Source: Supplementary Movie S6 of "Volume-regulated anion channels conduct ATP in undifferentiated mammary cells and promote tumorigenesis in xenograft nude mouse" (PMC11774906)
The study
The authors image ATP release from breast cell lines and primary mammary cells in real time, and test whether volume-regulated anion channels (VRACs) take part, using drugs and shRNA against LRRC8A, an essential VRAC subunit.

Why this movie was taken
Three kinds of MCF10A human breast epithelial cells (non-targeting control, and LRRC8A knockdown with shA1 or shA2) grow on separate collagen-gel patches on one cover glass and are filmed together. Hypotonic solutions (30%, then 50%) are applied in sequence; the frames do not mark when, and the clip may not cover both. Luciferin-luciferase in the medium emits light where there is ATP outside cells, so brighter grey means more ATP. Cells themselves are not shown. No printed label says which patch is which. Clock apparently min:s, 00:00 to 08:27, about 3 s per frame. No scale bar in the frames.

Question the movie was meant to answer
Does ATP luminescence change during hypotonic stress, when and where, and do the three patches behave alike or differently?

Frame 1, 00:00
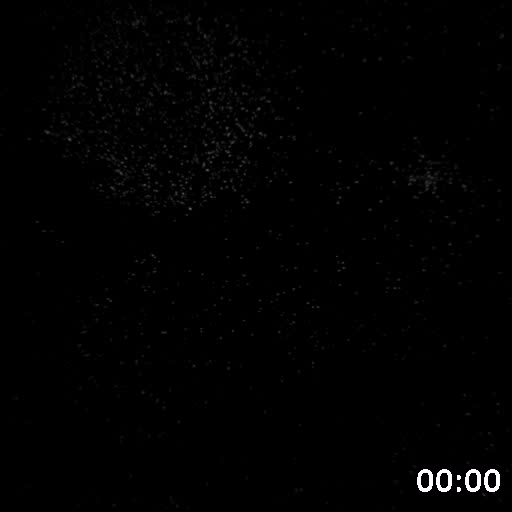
MCF10A epithelial cells hold millimolar ATP in their cytosol, while the fluid around them normally contains very little, because release is small and surface ectonucleotidases break ATP down. Hypotonic medium drives water into such cells. Swelling is known to open VRACs, LRRC8 channels that need LRRC8A and let out chloride and organic osmolytes, so the cells can regain their volume. ATP can also leave swollen cells, where it signals to neighbours through P2 receptors. Whether it leaves through VRAC is what the LRRC8A knockdowns probe, with luciferase turning extracellular ATP into light.

At this point extracellular ATP is low but not equal across the field. One patch already stands out as a broad, rounded area of faint signal, visible mainly after brightening. Two other areas give sparse signal, roughly six to seven times weaker on this display but still above the nearly dark gaps, so cells there probably also keep up a little extracellular ATP. A small cluster at the rim of one weak patch marks a local pool, perhaps leaked by damaged cells. The individual specks are sparse photon detections, not cells.

The brighter patch may have more cells, higher basal release, slower ATP breakdown or a response to handling. An early osmotic response is also possible, since the solution change is unmarked. Its brightness does not identify its genotype.

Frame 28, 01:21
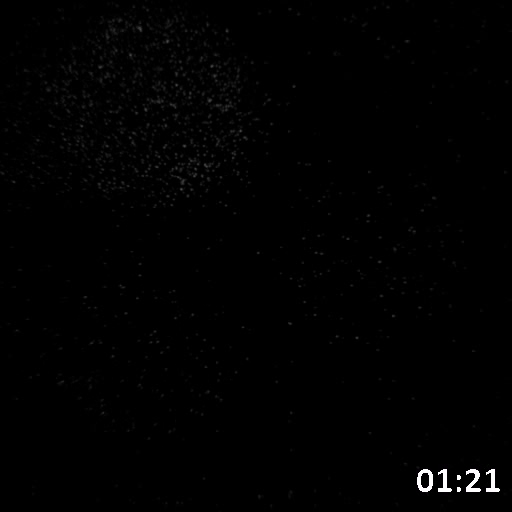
Extracellular ATP drops suddenly and then recovers in all three patches, without yet rising clearly above its starting level. Between 00:30 and 00:39 the signal falls to about half over the bright patch and by a third or more over the other two, the isolated cluster vanishes, and ATP from the bright patch is displaced past one flank, blurring its outline there. Such an abrupt change across the field is probably fluid movement as a solution is added, which dilutes and carries away ATP. In related experiments with such patches, medium is exchanged by capillary action over about 30 s (PMC8401269). A hot spot at that patch's edge appears only at 00:42 and is gone at 00:45, so it is too brief to count as a release site.

By 01:21 the bright patch is back near its starting signal and climbing. The other two, sparse rounded areas, also return to about their starting levels, so in proportion they recover nearly as well, from a much smaller pool. Cells in all three patches are therefore probably still supplying ATP that builds up again after dilution. If hypotonic medium has arrived, any swelling-induced release is still small, or only starting. The bright patch was already ahead at the start, so its lead cannot yet be credited to VRAC.

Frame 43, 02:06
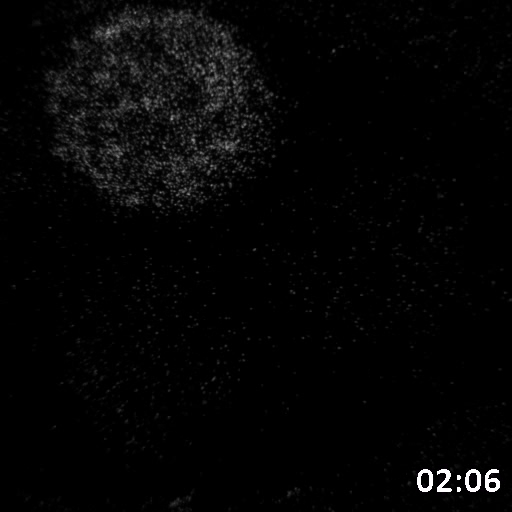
The cells of the bright patch have begun a strong, sustained ATP release that accelerates as it goes. Their signal already creeps up from 01:21, gains about half by 01:36, then roughly doubles every 15 s, reaching about six times its 01:21 level at 02:06. This is probably the response to hypotonic swelling. An accelerating build-up over tens of seconds fits channels opening as cells swell, perhaps helped by ATP itself, which is known to activate VRAC through P2Y receptors in other cells (PMC11177392). It fits one burst of lysis less well, but vesicle release, another ATP channel or gradual arrival of the solution could give the same course.

ATP rises across the whole patch, so many cells take part, but unevenly: denser spots are evident by about 01:40 and many stay in place, probably where cells release more or are more crowded. The patch edge becomes sharper because local supply now outpaces loss by diffusion and breakdown.

The other two patches also respond, but weakly: their signal roughly doubles and remains 15 to 20 times below the bright patch. In one of them the outer flank takes the lead by about 01:54, rising several-fold. If all three met the same medium, most cells there respond far less. That is what LRRC8A loss would predict if VRAC carries or controls the release, but genotype is unlabelled and the bright patch's head start leaves cell number unresolved.

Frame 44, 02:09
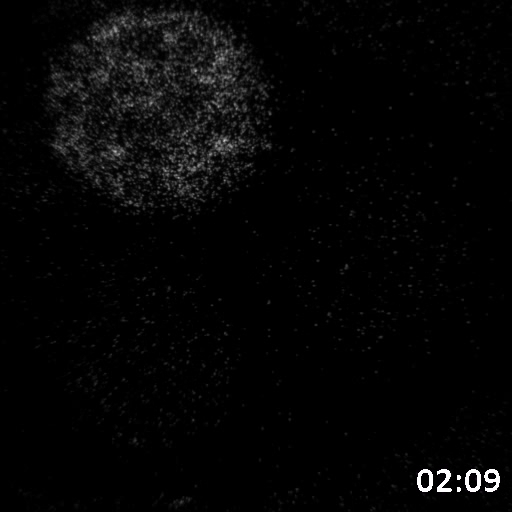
The cells of the bright patch keep adding ATP: even over these 3 s the patch signal rises by about an eighth, a step as large as those just before it and far above frame-to-frame flicker. Supply therefore continues without a pause and still outruns loss.

Release remains uneven. Two dense spots in the half of the patch facing its neighbours hold their positions, as they have for the past half minute, while any change within a single spot is no more than flicker. The lasting spots probably overlie groups of cells that release more ATP or are more crowded. Three seconds alone is too short to prove continuing supply at one spot, because a large enough pool of ATP would not diffuse away that fast.

The other two patches stay sparse, with no change that such a short step could resolve. ATP from the bright patch shows no clear spread toward them, so their faint signal probably comes mostly from their own cells.

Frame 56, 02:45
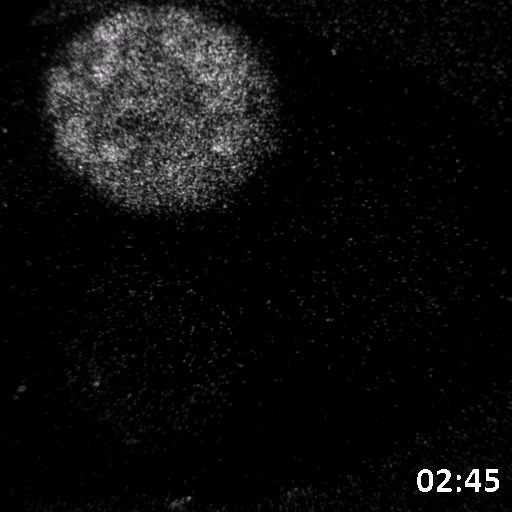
The cells of the bright patch are now accumulating ATP at their fastest. The signal climbs about 2.7-fold from 02:09 to 02:45, gaining most per second around 02:30 to 02:40. Luminescence follows ATP concentration, so an increasing slope up to that point means that supply minus loss was still growing, as expected while more channels open or more cells join in.

ATP now fills much of the darker ground between the dense spots, probably because more cells are releasing and ATP is diffusing between them. Two of the earlier spots persist, and others strengthen along the flank away from the nearest patch, which points to local differences in release or cell density. The patch outline barely expands, so ATP stays concentrated near its source with little sign of bulk flow.

The other two patches each roughly double, one of them mostly along its outer flank, but from so low a level that the gap still widens: the bright patch is now over 20 times brighter than one and over 30 times brighter than the other. Reduced VRAC activity there could explain this. Faint signal also rises at the field's corners, outside the three patches, in step with the bright patch, so it is probably mostly scattered light.

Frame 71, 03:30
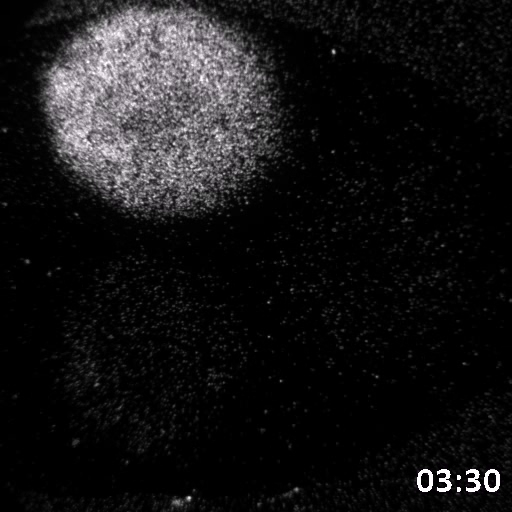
The cells of the bright patch are still adding ATP faster than it is lost, but the net gain is already shrinking. The signal rises by about 60% from 02:45 to 03:30, while the climb slows to roughly half its earlier rate. Loss by diffusion and breakdown grows with the pool, and volume recovery, which would normally let swelling-activated channels close, may also be starting to lower release.

ATP also becomes more evenly distributed. Dense spots merge into a broad bright band along the flank away from the neighbouring patches, while the centre lags. Diffusion over 45 s should carry ATP one to two hundred micrometres, which would blur spots but not cross the gaps, which remain dark. As such patches are millimetres wide in related work (PMC8401269), wider filling probably also needs release from cells between the spots.

Both weak patches respond on their own scale. The second patch nearly doubles, with its outer flank, ahead since about 01:54, now plainly visible. The third gains about half, and is slightly brighter on its side away from the bright patch, so its own cells, not spillover, probably supply this ATP. If these are the knockdowns, residual LRRC8A or another release route could explain the small signals.

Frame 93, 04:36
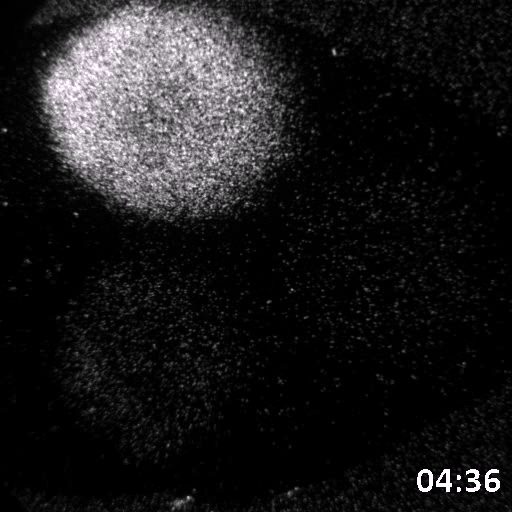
The cells of the bright patch still supply ATP slightly faster than it is lost, but accumulation is nearly over. The signal climbs about 12% to 04:03, then only about 4% more by 04:36. Supply may be approaching balance with diffusion and breakdown, perhaps as regaining volume closes some channels. The brightest flank is starting to reach the top of the display range, which hides part of any further rise there.

The darker centre partly fills in, as diffusion from neighbouring cells or later release there would produce. ATP now also spreads slightly past the edge facing the third patch, while the opposite edge stays sharp, so weak flow may be adding to diffusion.

The weak patches do not slow as much. The second gains about 60%, with signal extending from its outer flank across much of the patch, so more of its cells probably contribute. The third gains nearly half and stays brighter on its side away from the bright patch. Both remain at least ten times dimmer after three minutes, which argues against a merely short delay and fits reduced LRRC8A, although they respond more slowly as well as less, and genotype and cell number remain unknown.

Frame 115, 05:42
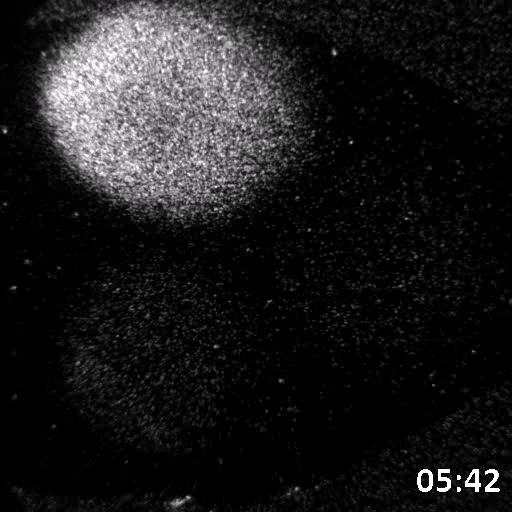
The cells of the bright patch now hold extracellular ATP at a plateau: the signal peaks near 05:00 and by 05:42 is within about 2% of that peak. ATP is probably still being released, at a rate that roughly matches diffusion, breakdown and slow flow. Volume recovery may have closed some channels, but a stable pool with little release and slow loss could look similar.

ATP gradually spreads farther past the edge facing the third patch, while the opposite flank stays bright and sharply bounded. This asymmetry strengthens the case for weak flow on top of diffusion.

The cells of both weak patches keep accumulating ATP while the strong patch levels off, each gaining about a fifth. In the second patch the outer flank stands out less because the rest catches up, so more of its cells probably contribute. The third brightens most on the side away from the bright patch, which again points to its own cells. Their slower, still rising course means that kinetics as well as size differ between patches, though both remain at least ten times dimmer. Continued rise there also argues against a general failure of luciferase. No second surge marks a stronger hypotonic step.

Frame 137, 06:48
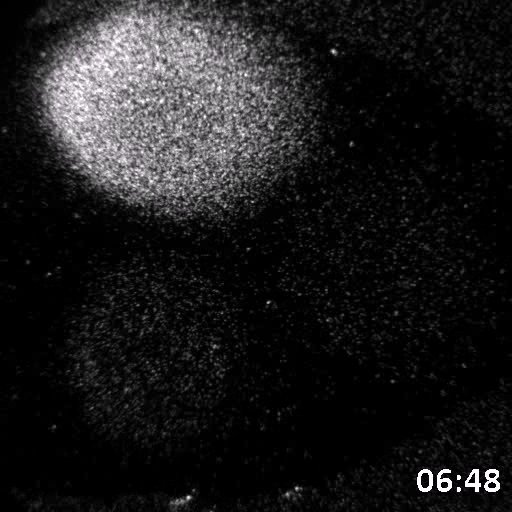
The cells of the bright patch no longer release ATP fast enough to hold the plateau: the signal over the patch sags by about 6% from 05:42 to 06:48, with no sudden drop. Supply is probably falling below loss by diffusion, breakdown and slow flow, as expected if cells regain volume and their swelling-activated channels close. Part of the fall is ATP moving rather than disappearing, since the fringe around the patch brightens as the patch dims. A general decline of luciferase is unlikely, because both weak patches keep brightening, but local loss of luciferin over the strong patch could contribute.

The loss is uneven. The flank away from the third patch stays brightest, so release there probably continues or remains strongest, while the lower flank thins by about a tenth. ATP trails farther past the edge facing the third patch, in keeping with weak flow, and a much fainter fringe starts to form on the opposite side.

The cells of the weak patches still gain ATP, about 10% in the second and 14% in the third, so a small, slow response goes on there as the strong one wanes. The difference narrows from both sides but stays large, at about nine- and seventeen-fold. Again, no second surge marks a stronger hypotonic step.

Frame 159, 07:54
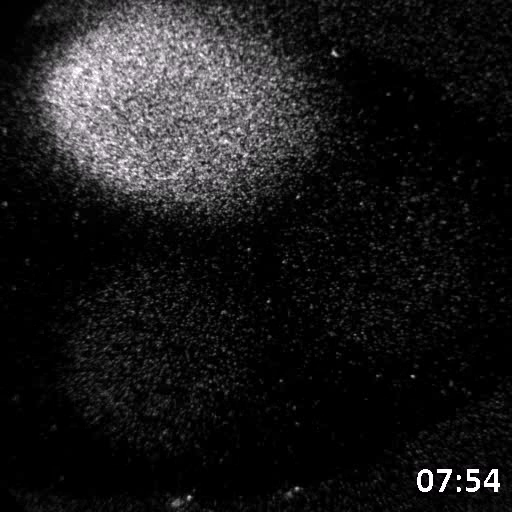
The cells of the bright patch continue to lose ground: extracellular ATP over the patch declines by about 5% from 06:48 to 07:54. The fall is interrupted near 07:06 by a rise of 2 to 3% that fades within half a minute; a small fluid disturbance or a brief extra release could cause it, and it is far too small for a new hypotonic response. Release probably persists at a reduced rate, since the flank away from the third patch still holds the most ATP after more than a minute of further loss, although slow clearance of an existing pool could contribute.

ATP also blurs that flank's formerly sharp edge more strongly, and the faint fringe outside it grows by more than half, while the lower flank thins. Diffusion outward as local supply weakens would produce this. Because ATP now spreads on this side as well as toward the third patch, steady one-way flow is a less complete explanation than I suggested earlier.

In the weak patches, the second gains only about 5% and is levelling off, while the third still rises by about 14%. The gap therefore narrows mainly because the strong response wanes, and partly because the third patch keeps accumulating ATP. Which patch is the control remains unproven.

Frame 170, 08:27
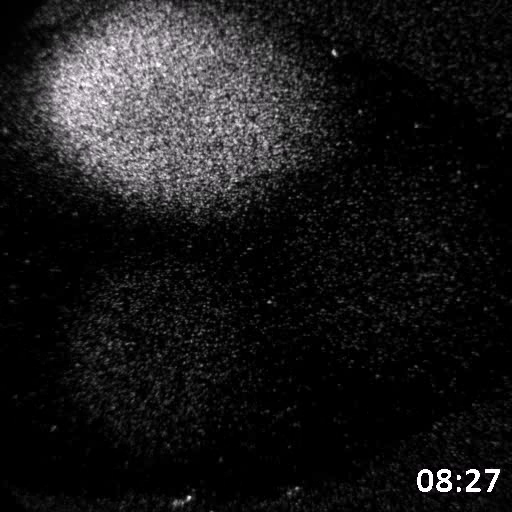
The cells of the bright patch end the movie with their response waning but not over: extracellular ATP falls by another 4% from 07:54 to 08:27, at least as fast as in the minute before, yet the pool remains more than 25 times its level before the rise. Some release probably continues, most strongly along the flank away from the third patch, which still holds the most ATP. Diffusion keeps softening that flank's edge, while ATP still trails off gradually toward the third patch.

The two weak patches hold steady over these 33 s, at the top of a slow rise that went on for minutes. Over the whole movie, one population accumulates ATP over minutes, plateaus and slowly declines. The other two do respond, later and far more weakly: they end at about an eighth and a fourteenth of the strong patch, after lagging by more than 20- and 30-fold during its steepest rise. Relative to their own low starting levels, however, they also climb more than tenfold. One strong and two weak patches is the pattern expected if both LRRC8A knockdowns blunt swelling-induced release, and in related work knockdown suppressed this release in MCF10A cells (PMC8401269). Unlabelled genotypes, unknown cell numbers and the bright patch's early lead keep this an inference here. With only one sustained rise, the movie shows no separate responses to the 30% and 50% steps.

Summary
Hypotonic medium swells epithelial cells. Swelling is known to open VRACs, and ATP can also leave the cells by routes still under study. Luciferase reports the extracellular pool, which reflects release minus diffusion, flow and breakdown. At 00:00 one patch already had about six to seven times more signal than the other two. Between 00:30 and 00:39 signal fell by a third to a half over all three, probably because a solution was added, and by 01:21 all had recovered to about their starting levels. From then the cells of the leading patch released ATP at an accelerating pace, doubling the signal about every 15 s between 01:39 and 02:09, first in scattered dense areas, then across nearly the whole patch (03:30). Accumulation was fastest near 02:36, slowed from about 03:00, reached a plateau around 04:36 to 05:42, then declined by about 15% to 08:27. Volume recovery probably lowered release, and ATP spreading past the patch edges explains part of the fall. The weak patches also responded, slowly: one led by its outer flank from about 01:54, and both kept rising while the strong patch levelled off and declined, flattening only near the end.

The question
The movie answers partly. Extracellular ATP clearly changes in all three patches after the fluid movement, but not alike. One patch rises fast and far (02:09, 02:45, 03:30), plateaus by 04:36 and wanes after 05:42. The other two rise slowly and stay far dimmer: more than 20 and 30 times at 02:45, still about 8 and 14 times at 08:27. This fits LRRC8A supporting the speed and size of swelling-induced release, with the strong patch probably the control, as related work found for these cells (PMC8401269). The movie cannot prove it, because genotypes, solution changes and cell numbers are not shown and the strong patch led at 00:00. Only one sudden fluid movement and one sustained rise appear, so it cannot separate the 30% and 50% steps, nor show whether ATP passes through VRAC itself.

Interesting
First, the strong patch has more ATP before its main rise (00:00), and all three regain their starting levels after dilution (01:21). If it is the control, LRRC8A might support resting or handling-induced release. The difference is clear, its cause uncertain, and because of the lead the proportional difference between responses is smaller than the absolute one. Counting cells, measuring ATP breakdown and restoring LRRC8A in knockdown cells would test this.

Second, release is strongest in scattered dense areas (02:09), and later one flank dominates (03:30 to 08:27). Cells may differ in swelling, channel activity or crowding, or receive the solution at different times. The unevenness is clear, but local release rates are not. Imaging cell volume and nuclei alongside ATP, with the perfusion direction reversed, would separate these.

Third, the weak patches keep gaining ATP as the strong one levels off and wanes (05:42, 06:48), the third patch even to 07:54. It is brightest on its side away from the strong patch, so spillover is an unlikely source. Residual LRRC8A or a slower route, such as another channel or vesicles, could supply it. I am fairly sure of the slow rise, but not of its route. A VRAC blocker, LRRC8A knockout cells and inhibitors of vesicle release, applied to the weak patches, would test it.

